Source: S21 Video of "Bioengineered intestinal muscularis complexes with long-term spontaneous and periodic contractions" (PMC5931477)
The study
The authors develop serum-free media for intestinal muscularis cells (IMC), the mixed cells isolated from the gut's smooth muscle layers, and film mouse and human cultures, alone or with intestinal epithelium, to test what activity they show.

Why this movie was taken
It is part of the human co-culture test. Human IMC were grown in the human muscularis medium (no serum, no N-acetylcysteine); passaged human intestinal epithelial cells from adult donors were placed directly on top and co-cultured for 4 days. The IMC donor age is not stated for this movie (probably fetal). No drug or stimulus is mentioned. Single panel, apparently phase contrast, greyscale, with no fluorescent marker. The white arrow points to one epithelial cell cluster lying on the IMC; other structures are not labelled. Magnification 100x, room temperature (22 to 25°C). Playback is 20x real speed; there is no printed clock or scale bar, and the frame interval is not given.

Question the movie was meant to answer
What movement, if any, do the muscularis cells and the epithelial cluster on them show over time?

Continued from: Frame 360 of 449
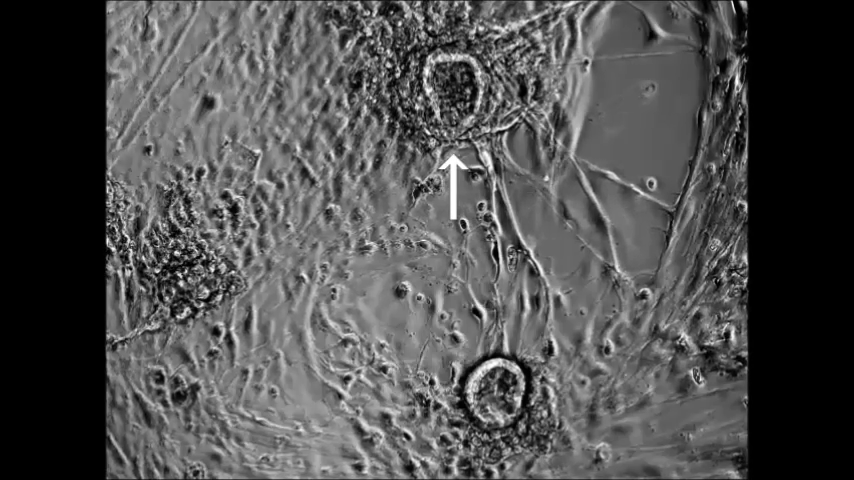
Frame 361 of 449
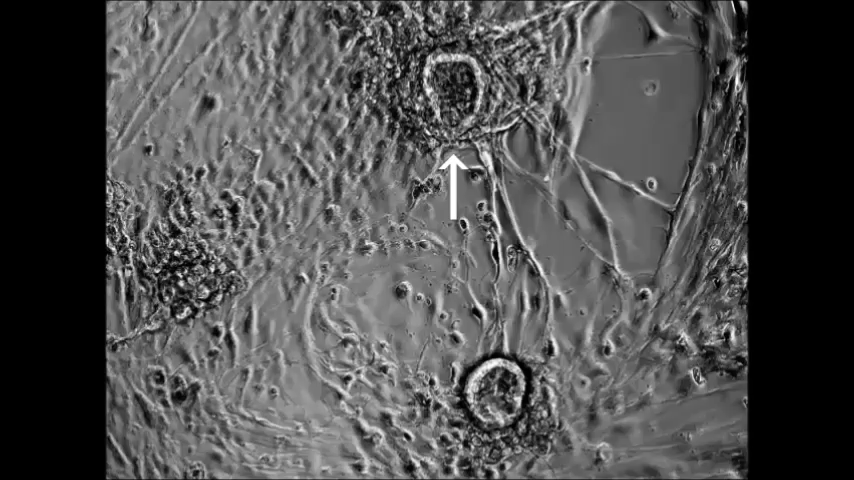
The muscularis has almost completed its release beside the epithelial mound. In this single step the strand junction is at its outward position; any further shift is too small to separate from the change in fine texture across the tissue, which is probably another compression refresh. The lower strand keeps its gentle bend, and both far anchors stay put.

The crossing fibres on the mound's flank, which lie between the strand junction and the epithelial cluster, also keep their spacing and angle. Any smooth muscle-like cells there are therefore not visibly shortening, and calcium is probably low again after the weak pull. One step probably covers only about a second, so this can't show when the next pull is due. The arrowed epithelial cluster and second rounded body remain still.

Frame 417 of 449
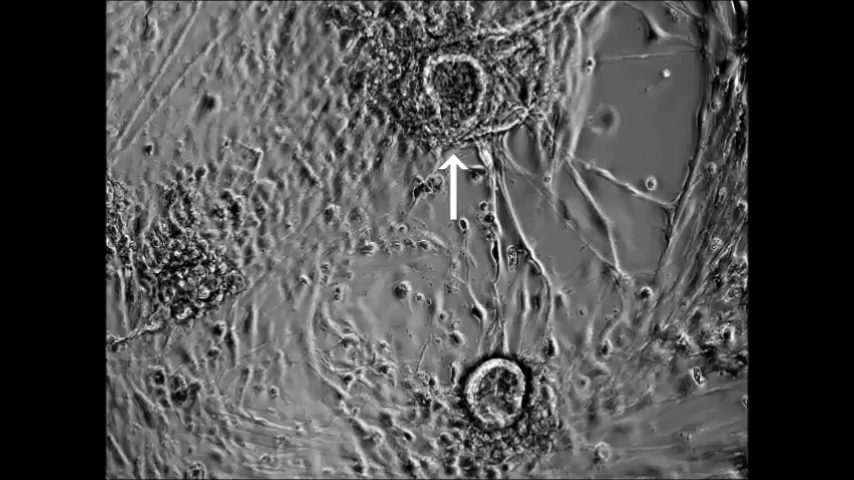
The muscularis moves the epithelial cluster visibly for the first time, in a new pull driven from within the epithelial mound. Earlier in the interval the mound already stirs: between about frames 361 and 375 it carries the cluster toward its lower edge by about 2–3% of the cluster's width. The cluster then moves sideways and drifts most of the way back by about 408. The strand junction makes a weak inward excursion at about 376–390 and returns by about 404, though an out-of-focus body passes close to it then and may have touched it.

From about frame 410 the junction moves inward and slightly toward the lower sheet. The lower strand keeps its bend and hardly shortens, so it probably isn't the driver. Instead, the mound's lower edge draws into a smoother, continuous band, and the crossing fibres on its flank change course. Smooth muscle-like cells there are probably shortening together as calcium rises and engages myosin.

From about frame 413 the cluster slides toward the flank while the junction moves in, as expected if tissue between them shortens. Its two flanks move unequally and in opposite directions along its length, so it is turned and slightly deformed, not just carried; a small focus shift could add to its changed look. The second rounded body shifts slightly too.

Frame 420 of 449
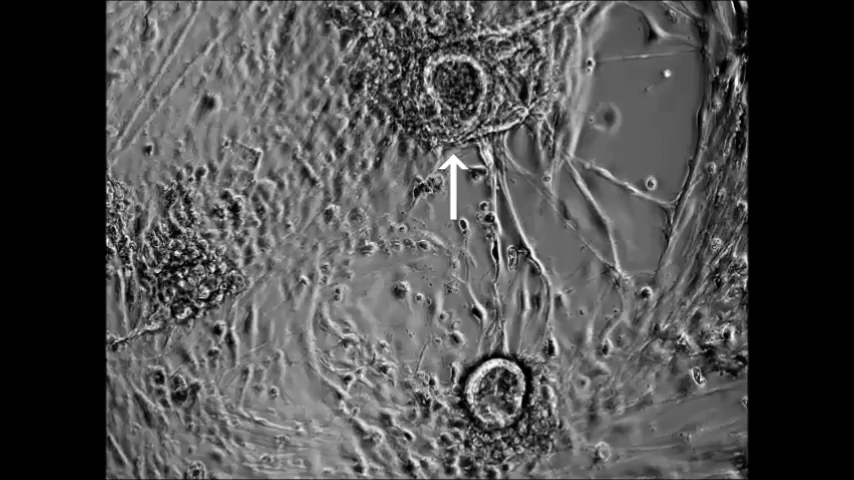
The muscularis continues the pull within the epithelial mound, and the epithelium now moves more than the strands do. Over these three steps the strand junction stays close to its inward position, apparently at the plateau of the pull, while the arrowed cluster keeps sliding toward the flank by a further 1–2% of its width. Its flank-side rim moves farther than its opposite rim, so the cluster is slightly widened and turned as well as displaced, and its outline becomes rounder and more complete on its lower flank side.

The band along the mound's lower edge and flank also shifts a little, and the fibres around the epithelial cluster look more closely wrapped. Smooth muscle-like cells there are probably still shortening, with calcium raised and myosin engaged, and they lie right against the epithelium. The lower strand doesn't shorten and both far anchors hold, so the strands are probably being held passively. The movement is smooth from step to step, which favours a real force on the epithelium, although a small focus change could add to the new look of the rim.

The second rounded body and the opposite muscularis mound move hardly at all over these steps.

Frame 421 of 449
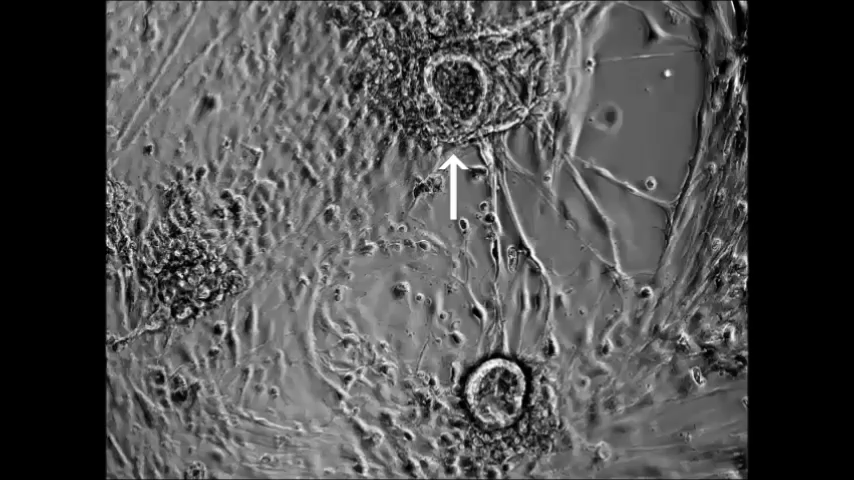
The muscularis holds its pull within the epithelial mound, with neither further shortening nor release of the strands resolvable in this single step. The strand junction stays drawn inward, the smooth band along the mound's lower edge keeps its course, and the lower strand keeps its bend and length. Smooth muscle-like cells in the mound are probably still at a force plateau, with calcium raised and myosin engaged, but one step probably covers only about a second and would miss a slow release.

The arrowed epithelial cluster shifts very slightly farther toward the flank, though part of this step, and the change in fine texture of its rim and the surrounding fibres, probably comes from another compression refresh. Its displaced and rounder outline was already in place before this refresh, having built up smoothly over the preceding steps, so the refresh does not explain it. A return of the cluster together with the junction on release would further support a force transmitted from the muscularis. The second rounded body and opposite mound remain still.

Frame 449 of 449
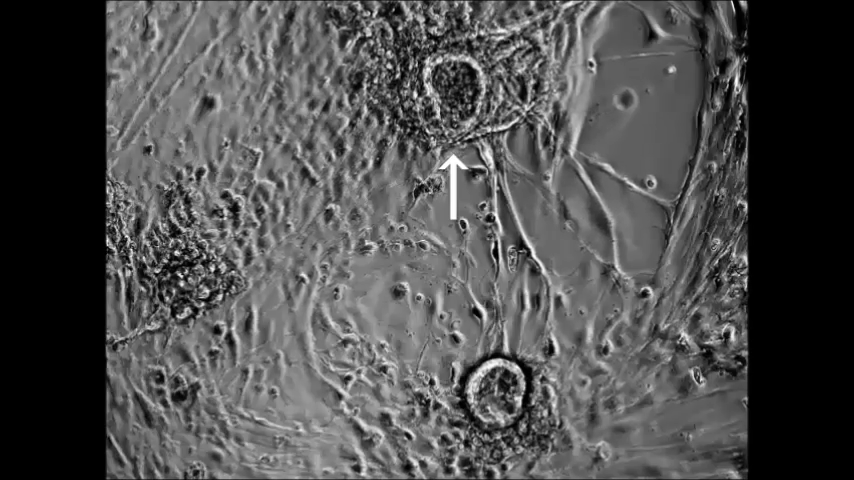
The muscularis mostly lets go of its last pull. The strand junction beside the epithelial mound eases outward, fastest until about frame 435, then creeps the same way to the end. The lower strand stays bent while both far anchors hold, so smooth muscle-like cells in the mound are probably relaxing as calcium is cleared, with elastic recoil drawing the strands back. The smooth band along the mound's lower edge persists, so some shortening or reshaping may remain.

The arrowed epithelial cluster returns too, but later and less completely. It lingers near its displaced position until about frame 430, then slides back from the flank by roughly half of its last shift, while its rim becomes less complete below. Its return with the relaxing mound supports a real, mechanically transmitted movement, although a change in focus could contribute to the rim's look. An out-of-focus body drifts outward too, though similar drifts earlier did not carry the junction along.

Overall, the muscularis contracts slowly and locally, with pulls of very different strength, and moves the epithelium by only a few percent of its width. The second rounded body eases slightly back. Whether ICC, neurons or muscle cells themselves initiate the pulls remains unknown.

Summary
The muscularis cells form sheets, dense mounds and strands that can carry force between them. Smooth muscle-like cells probably shorten as calcium engages myosin and relax as it clears, with elastic tissue helping the return. Beside the arrowed epithelial mound, the tissue makes repeated local pulls that reverse. Strong ones start at about frames 30, 79 and 290. Weaker ones, about a quarter to a third as large at the strand junction, start at about 170, 200, 219, 253, 334 and 376, and a somewhat larger one at about 410. The pull at 290 shortens and straightens the lower strand; the one at 410 seems to arise within the mound. The mound under the second rounded body shifts on its own at about 145–170 and partly returns by 205. The opposite mound shows no such reversals. If the movie plays at 30 frames per second, as the companion human movie's listed times imply for that file, one frame is about 0.7 s and the whole recording about 5 minutes. No marker identifies the cells or their pacemaker.

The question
The muscularis shows spontaneous, local, reversible movement, clearest at frames 30–79, 79–117, 290–315 and 410–449. Drifting particles don't follow these reversals, so medium flow is a poor explanation, though passing bodies could have contributed to the weak shifts near 219, 253, 334 and 376. Onsets are uneven early on, with a gap of about 90 frames, but from about 219 they come every 34–44 frames, roughly 25–30 s if the timing above holds. This hints at a slow rhythm of varying strength, but the events are too few and some too weak to establish one.

The epithelial cluster moves, but little. It shifts by about 3% of its width in the first pull, by a few percent at 361–375 with the mound, and by about 5–6% at 413–421, when it also turns and deforms; it then returns about halfway by 449. It hardly follows the strong pull at 290. Passive transfer of force from the mound is the best explanation, because the cluster moves with the tissue around it, although focus may alter its look. The companion mouse co-culture shows much larger displacement of its epithelium.

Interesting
1. The contractile site changes: the lower strand shortens at 290–297, the mound contracts at 410–421 while the strand stays bent, and the second mound shifts at 145–170 while the junction stays nearly still. The muscularis probably contains separate, poorly coupled contractile groups. Fairly sure. In contractile organoids from chick gut muscle, two units with different rhythms became synchronized when smooth muscle connected them (PMC12373395), so weak muscle bridges here might explain the lack of coordination. Calcium imaging with smooth muscle, ICC and neuronal markers, then gap-junction block or tetrodotoxin, would test this.

2. The epithelium moves most when the mound around it contracts, not when the strands pull hardest. Contact with the contracting cells may matter more than the size of the pull. Moderately sure, with one clear example. Myosin inhibition while tracking the cluster and the mound's fibres would test it.

3. Releases look slower than the fastest pulls, notably 290–295 against 297–315. Calcium clearance, slow myosin detachment or viscous tissue could set this. Moderately sure, given few events. Junction tracking with calcium imaging at 25 and 37°C would help distinguish them.

